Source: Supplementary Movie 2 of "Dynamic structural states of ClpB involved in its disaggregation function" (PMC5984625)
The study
The authors use high-speed atomic force microscopy (HS-AFM) to film single oligomers of ClpB, an ATP-driven bacterial machine that pulls apart protein aggregates and is generally described as a ring of six subunits. The protein is from Thermus thermophilus; there are no cells. They vary the nucleotide and test mutants.

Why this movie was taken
It is one of a series (Movies 1-5) of the same protein at different ATP concentrations; here 100 µM. The protein is ΔN-TClpB, lacking the N-terminal domain and used as wild type. For HS-AFM, samples were preincubated with 2 mM ATP at 55 °C for 1 min, adsorbed on bare mica and imaged in buffer at 25 °C, with the AAA2 side preferentially facing the mica. Single panel, opening with a title card. There is no fluorescent marker: colour shows surface height, brighter being higher. One frame per 0.1 s, labelled real time; the printed clock reads 29.4 s at the end. Neither scale bar nor height scale is given for this movie.

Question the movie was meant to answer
What do the shape and surface height of a ClpB oligomer look like over time at this ATP concentration?

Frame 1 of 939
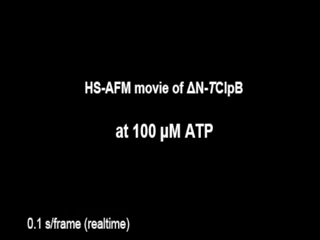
ClpB is a disaggregase of the AAA+ family. Each subunit carries two ATPase modules, AAA1 and AAA2, with a coiled-coil middle domain inserted in AAA1, and the N-terminal domain has been removed here. In other work, six subunits usually assemble into a two-tiered ring around a central pore. ATP binding and hydrolysis move loops lining that pore, so the ring grips a polypeptide and threads it out of an aggregate, in cells with help from the DnaK chaperone system. ATP also helps hold the subunits together, and cryo-EM structures of ClpB and its relatives often show asymmetric, spiral arrangements rather than a flat ring.

The experiment asks how one oligomer's shape and height change while ATP is available at 100 µM, well below the 2 mM used for preincubation. Because AAA2 preferentially sits on the mica, the tip should mostly trace the AAA1 face, so a rise or fall in height could report subunits shifting along the ring axis. At 25 °C this heat-loving enzyme probably cycles slowly, and contact with mica may restrain it.

The opening frame is only a title card giving the protein, ATP concentration and 0.1 s frame interval, so the oligomer's state is still unknown.

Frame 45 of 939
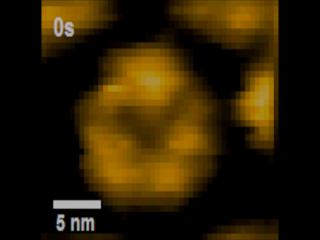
ClpB enters the recording as an assembled, closed ring with uneven height. At 0 s the oligomer is slightly elongated, about 14 nm by 17 nm by the 5 nm scale bar and somewhat widened by the tip, and it surrounds a lower centre where the substrate pore should lie. The preincubated assembly has therefore survived adsorption and the lower ATP concentration, at least in this particle. Neighbouring particles lie close by.

The subunits do not present a level face: one arc stands highest, lower segments flank it, and several intermediate lobes complete the far side. This would fit subunits in different nucleotide states being staggered along the ring axis, as in the spiral structures known from cryo-EM. A ring tilted on the mica could look similar. The lobes are too merged to count six subunits. Because this is the first image, and it is still fading in, it sets a starting shape but shows no movement yet.

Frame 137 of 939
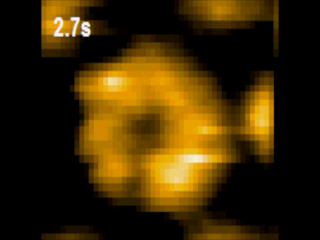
The ClpB ring stays assembled but does not hold one shape: height is redistributed among its subunits within a tenth of a second to a second. From 0.3 to 0.6 s the side opposite the first high arc rises level with it and bulges outward, and the particle lengthens from about 17 to 19-21 nm; contact with a neighbour there may contribute. By 0.8 s the ring is compact and nearly level again. From 0.9 to 1.4 s one subunit carries the peak, about a subunit's width round from the earlier bulge, beside a low groove. The peak falls at 1.5-1.6 s.

Between 1.8 and 2.3 s a cleft repeatedly cuts one flank, deepest at 1.9 and 2.3 s, and joins the pore to the outside, although protein still stands above the mica there. It has closed by 2.4 s, when the single peak and its groove are back. A fixed tilt cannot explain this. More likely, AAA1 modules move along the ring axis and one interface loosens and reseals. ATP binding, hydrolysis or thermal motion could drive it, and the single high point beside a groove resembles a spiral with one seam, a class described for this protein by HS-AFM (PMC8376356).

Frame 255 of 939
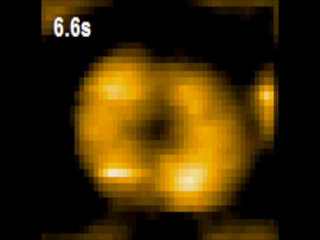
The ClpB ring switches abruptly at 3.6-3.8 s from a shape with one high point to a longer-lived arrangement that looks like two half-rings. From 2.7 to 3.5 s one lobe usually stands highest, beside a single low groove, as in a spiral with one seam. At 3.6 s one arc shifts away and a notch cuts the flank between it and that peak. By 3.7-3.8 s a second peak stands across the pore, a second groove has opened beside it, the pore reads much deeper and the particle has lengthened from about 17.5 to 19.5 nm. Apart from a brief return to one peak at 4.3 s, the twofold pattern then holds.

The simplest reading is that a second interface loosened opposite the first, giving two three-subunit units, each with one high subunit. HS-AFM of this protein has a class like this, the half-spiral, described as resembling a dimer of trimers with two seams (PMC8376356). Uneven nucleotide occupancy at 100 µM ATP could favour it, but nucleotide is not seen here. The grooves still have height, so the ring has not come apart. At 6.6 s a low lobe flashes high in one thin strip, most likely scan noise.

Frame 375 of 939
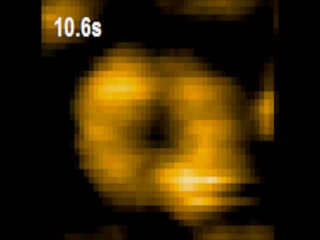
The ClpB ring holds its twofold arrangement for another four seconds, with no lasting change of state. The same two opposite lobes stay highest throughout, and one of them is nearly always the taller, so the high position is not seen passing from subunit to subunit. The low lobe that flashed at 6.6 s is back to its usual height in the next image.

By 10.6 s about six lobes can be made out, three per half, which fits a hexamer of two three-subunit units. One half usually steps down from its peak through a middle lobe to a lower end lobe. In the other, the middle and end lobes stand nearly level and the end one is often slightly higher, so only one half is a clear staircase. ATP turnover may be too slow at 25 °C and 100 µM ATP to break this pattern, turnover may leave it unchanged, or the mica could be pinning it. Streaks from one high lobe at 10.6 s may mean it is loosely held, or may simply be tip drag. The ring stays closed.

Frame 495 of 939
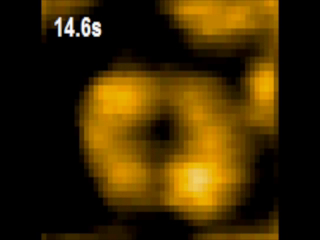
The ClpB ring stays in its twofold state, now almost eleven seconds old: the same two opposite lobes remain the high points, and no peak passes to a neighbouring subunit. The same peak is the taller throughout; the one across the pore exceeds it only in isolated images, such as 11.3, 12.5, 13.0 and 13.6 s, and always through a thin scan strip, so no real exchange of height between the halves is shown. The one-line flash at 11.9 s, running from a low lobe into the neighbouring particle, is almost certainly a scanning artefact.

The halves still differ in form. One steps down from its peak through the middle to the end lobe, while in the other the end lobe stands at least as high as the middle one in most images. Subunits may fluctuate locally, thermally or with nucleotide, within a stable framework, perhaps restrained by mica, but any such motion is no larger than the image noise here. The ring stays closed around its pore.

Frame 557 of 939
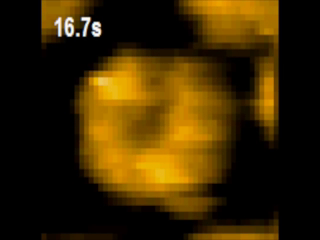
The ClpB ring keeps its twofold state through 16.6 s, then shows a rounder shape in a single image. The same two opposite lobes stay high across a deep pore and low grooves; a slightly shallower pore at 16.3 s is deep again by 16.5 s. At 16.7 s, one image later than the last clear twofold one, the stronger peak has dropped, high material lies closer to the pore and the facing half, the groove there has largely filled and the pore is much shallower.

One reading is that several subunits move together, closing a loose interface and narrowing the pore so the tip no longer reaches as deep. A nucleotide change in one subunit could trigger this, but so could brief release from the mica. An offset strip at the ring's edge suggests movement during the scan, so the 16.7 s shape is at least partly distorted and would have to persist before it counted as a new state.

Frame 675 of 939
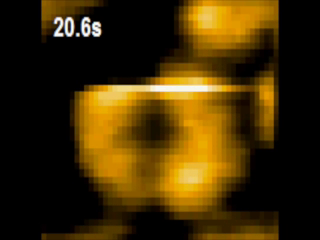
The ClpB ring is back in its twofold state by 16.8 s, a tenth of a second after the compact shape, which was therefore either a very brief excursion or a scan distortion, not a lasting new state. The pore is deep again, the groove has reopened and the same two opposite lobes are highest; they remain so through 20.5 s, apart from bright scan lines such as that at 17.5 s. That rapid return to the same pattern suggests a preferred arrangement of the subunits, perhaps set by nucleotide already bound, though contact with mica could also favour it.

At 20.6 s the usually low lobe at the end of one half seems to stand high beside the opposite half's peak. This apparent rise comes from a bright scan line that crosses both lobes, with the ring's edge cut off beyond it, so it is best read as tip contact or movement of the whole ring rather than a subunit rising. A neighbouring particle has moved closer since about 19.5 s and could be pushing on it.

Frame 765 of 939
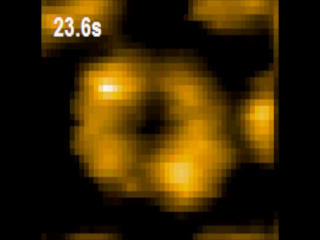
The ClpB ring is plainly in its twofold state by 20.7 s, so the disturbance at 20.6 s was a scan artefact or slip lasting one image, not a rearranged interface. The lobe that had seemed to rise is again low, and the same two opposite lobes stay highest through 23.6 s, with one exception. At 21.8 s the stronger peak drops, the groove beside it and the pore partly fill, and by 21.9 s everything is back. This resembles the single-image rounding at 16.7 s, but the ring's edge is ragged and shifted, so the particle may have moved during the scan.

Apart from such interruptions, the arrangement has now lasted almost 20 s, suggesting a stable framework of subunit contacts, perhaps set by bound nucleotide or by the mica. Peak heights waver between images, but not by clearly more than scan noise. Neighbouring particles shift in different directions at 23.6 s, one approaching as another retreats, yet the ring keeps its pattern. Crowding therefore probably does not set the twofold shape.

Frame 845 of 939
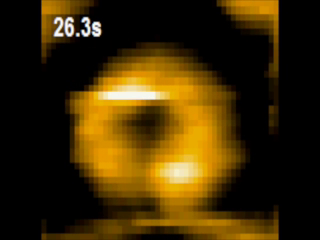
The ClpB ring keeps its twofold state until 25.8 s, is smeared for two images, and is twofold again straight afterwards. From 23.6 to 25.8 s the same two opposite lobes stay highest around a deep pore. At 25.9 and 26.0 s the whole particle and its neighbours are smeared along the scan lines, so those images say nothing reliable about subunit positions. By 26.1-26.2 s both peaks stand where they were and both grooves are open, so the subunit arrangement survived whatever disturbed the image, whether tip contact or sliding on the mica.

At 26.3 s the ring looks rounder, and the groove beside the second peak seems filled. That filling comes mainly from one thin bright strip across the peak and groove; the pore is about as deep as before and the lower lobes have not risen. A joint rise of subunits is therefore not supported. One neighbour has retreated while another now touches the ring, so contact may have disturbed the tip or the particle.

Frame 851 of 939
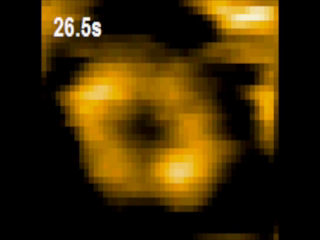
The ClpB ring still has its twofold state at 26.5 s, so the rounder look at 26.3 s did not mark a new state. At 26.4 s a bright scan line crosses the second peak and hides the groove beside it. By 26.5 s that peak stands clear as a compact lobe opposite the steady one, with the groove visible again and a deep, closed pore between them.

All parts of the ring, peaks included, stand somewhat lower at 26.5 s than a few images earlier, and its outline is sheared. That is what a shift of the whole particle, or a change in how the tip meets it, would give; it does not need subunits to sink. Nothing here times a relaxation or an ATPase step, since nucleotide is not visible and the preceding images are crossed by scan lines. The neighbour that touched the ring withdraws, and another now reaches the opposite edge, yet the two peaks hold.

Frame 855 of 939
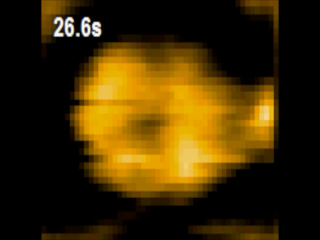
The ClpB ring becomes rounder and more evenly high within 0.1 s, losing the strong twofold contrast seen at 26.5 s. The two peaks still stand roughly in place but are less prominent, the low and intermediate subunits between them now stand nearly as high, the grooves have largely filled, and the pore is smaller and much shallower.

AAA1 modules may have risen together as loose interfaces closed, turning two half-rings into one closed ring, a change too quick to assign to an ATPase cycle. A rise in nearly every lobe could equally mean that the whole particle lifted or slid on the mica: its ragged edge suggests movement during the scan, and the thin high strip on one low lobe is doubtful. A neighbour now merges with the ring's edge, as another did at 26.3 s, so mechanical contact is possible too, while the neighbour on another side has withdrawn. The ring remains closed, and one image cannot decide between these readings.

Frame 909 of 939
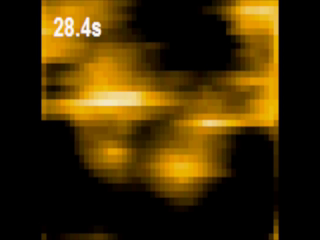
The ClpB ring stays rounder and more closed for about 0.3 s, then regains its twofold state. At 26.7 s one peak remains on an otherwise even ring; at 26.8 s even that has largely levelled, and the ring is compact, about 17 nm, around a shallow pore. Only the 26.6 s image is badly streaked, and the later ones agree with it, so this is the best candidate here for a real passage from half-rings to one closed ring, though the particle lifting on the mica is not excluded. By 26.9 s both peaks are back in the same places, so the ring returned to its former arrangement.

The image at 27.1 s is smeared beyond reading. At 27.2 s about six lobes surround a deep pore, again fitting a hexamer of two half-rings. One peak weakens at 27.5-27.6 s while the opposite one stays high. At 28.4 s streaks cross ring and neighbours, and neighbouring material crowds in at once, so the broken-up look there is most likely sliding on the mica or the tip losing track. Neither opening nor dissociation is shown.

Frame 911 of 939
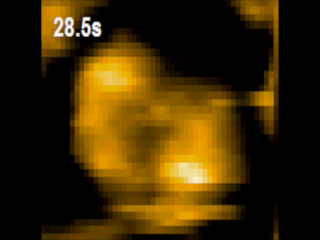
The ClpB ring is whole enough to recognise within 0.1 s, with its two opposite peaks back, so the broken-up shape at 28.4 s was most likely the particle sliding or the tip losing track. The neighbours that crowded in have withdrawn at the same moment, as expected if the whole field had been disturbed together.

The image is not yet clean. One flank beside the weaker peak is cut off along a scan line and still looks low, the pore is shallower than usual, and one peak stands well above the other. A subunit lagging behind could look like this, but so could a ring shifting partway through the scan, and the flat cut favours the shift. What can be traced of each half falls from its peak through a middle lobe to a lower one, fitting the arrangement seen before. The strip of material just beyond the stronger peak is also cut off along scan lines, so it could be a neighbour touching or the ring moving; it is not evidence of an extra subunit.

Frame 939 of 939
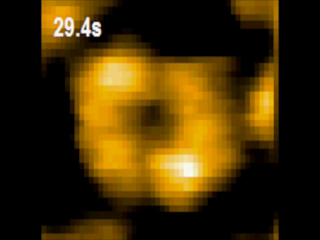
The ClpB ring ends the recording closed and in its twofold state. The cut flank has refilled by 28.6 s and the strip beyond the stronger peak is gone, so that strip was not an extra subunit. At 29.0 s the ring rounds again: one peak stays high, but the opposite one sinks, the groove beside it fills and the pore becomes shallow. At 29.1 s the weaker peak is still low, with a displaced edge, while the pore has reopened; by 29.2-29.3 s the peak has recovered. This is either a brief partial closing of one interface or the ring slipping. By 29.4 s about six lobes surround a deep pore, although one half's end lobe is as high as its middle one. A neighbour draws closer without altering the pattern.

At 100 µM ATP, this particle has thus kept two opposite high points for about 25 s, with brief interruptions. Uneven nucleotide occupancy may favour this, but mica could too. ATP turnover might also leave the height pattern unchanged, so the other ATP concentrations and mutants must test the cause.

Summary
ClpB is an ATP-driven AAA+ disaggregase. In other work, six two-module subunits surround a pore through which a polypeptide is pulled, and nucleotide-dependent shifts between subunits drive that pulling. Here the tip mostly traced the AAA1 face of one oligomer with no substrate added, so threading itself was not observed.

The particle began as an assembled, uneven ring. From 0 to about 3.5 s its shape changed quickly: it bulged at 0.3-0.6 s, carried mainly one peak beside one groove from 0.9 s, and showed a cleft through one flank at 1.8-2.3 s. At 3.6-3.8 s it switched to a longer, twofold shape with two opposite peaks, two opposite grooves and a deeper pore. About six lobes at 10.6, 27.2 and 29.4 s fit a hexamer of two three-subunit units; one half usually stepped down from its peak, while the other's two lower lobes were nearly level.

The peak positions then persisted. Rounder shapes lasted one image at 16.7 and 21.8 s, about 0.3 s at 26.6-26.8 s, and briefly recurred at 29.0 s. The images at 20.6, 25.9-26.0, 26.3-26.4, 27.1 and 28.4 s were spoiled by scan lines or smearing. The twofold shape returned each time.

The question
At 100 µM ATP, this oligomer is an assembled but uneven ring. After early reshuffling it spends more than nine tenths of the images from 3.7 s on with two opposite high points. This matches the half-spiral class described for this protein by HS-AFM, which resembles a dimer of trimers with two seams (PMC8376356). It makes brief excursions toward a rounder, closed ring. The early cleft comes closest to opening, but protein still stood above the mica there; no dissociation was seen.

The movie answers the question partly. The persistent twofold shape is clear at 10.6, 19.9, 23.6, 27.2 and 29.4 s. The 26.6-26.8 s rounding is the most credible excursion; those at 16.7 and 21.8 s are single images with shifted edges. Height is only relative, and this is one particle at one concentration. In the same study's movies, two opposite peaks also last for seconds at 10 and 500 µM, whereas the particles titled 1 and 2 mM look mostly like evener single rings, one of them opening into a C-shape. That suggests low ATP favours half-spirals, but one particle each cannot prove it.

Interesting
First, the two peaks kept their places for about 25 s. Either subunits rarely exchange states here, or turnover leaves the AAA1 height pattern unchanged, or mica pins the ring. I am confident of the persistence, not its cause. Comparing ADP, ATPγS and hydrolysis-deficient mutants, with ATPase rates measured at 25 °C and on a second surface, would separate these.

Second, the settled pattern appeared in about 0.2 s, when a second groove opened opposite an existing one. Its axis lies about one subunit round from the brief two-peaked shape at 0.3-0.5 s. This may mean that a spiral with one seam gains a second, and that more than one pair of interfaces can loosen, although the ring could instead have turned on the mica. I am moderately confident of the switch and less so of the seam reading. Averaging many such switches, simulating AFM images from cryo-EM models, and cross-linking neighbouring subunits would test it.

Third, rounding reversed within about 0.1-0.3 s, always to the same two peaks. This could mean shallow energy barriers between a half-spiral and a closed ring, with a remembered pair of seams. My confidence is low, because sliding, neighbours and tip contact could mimic it. Sparse particles, varied tip force and opposite scan directions would help.

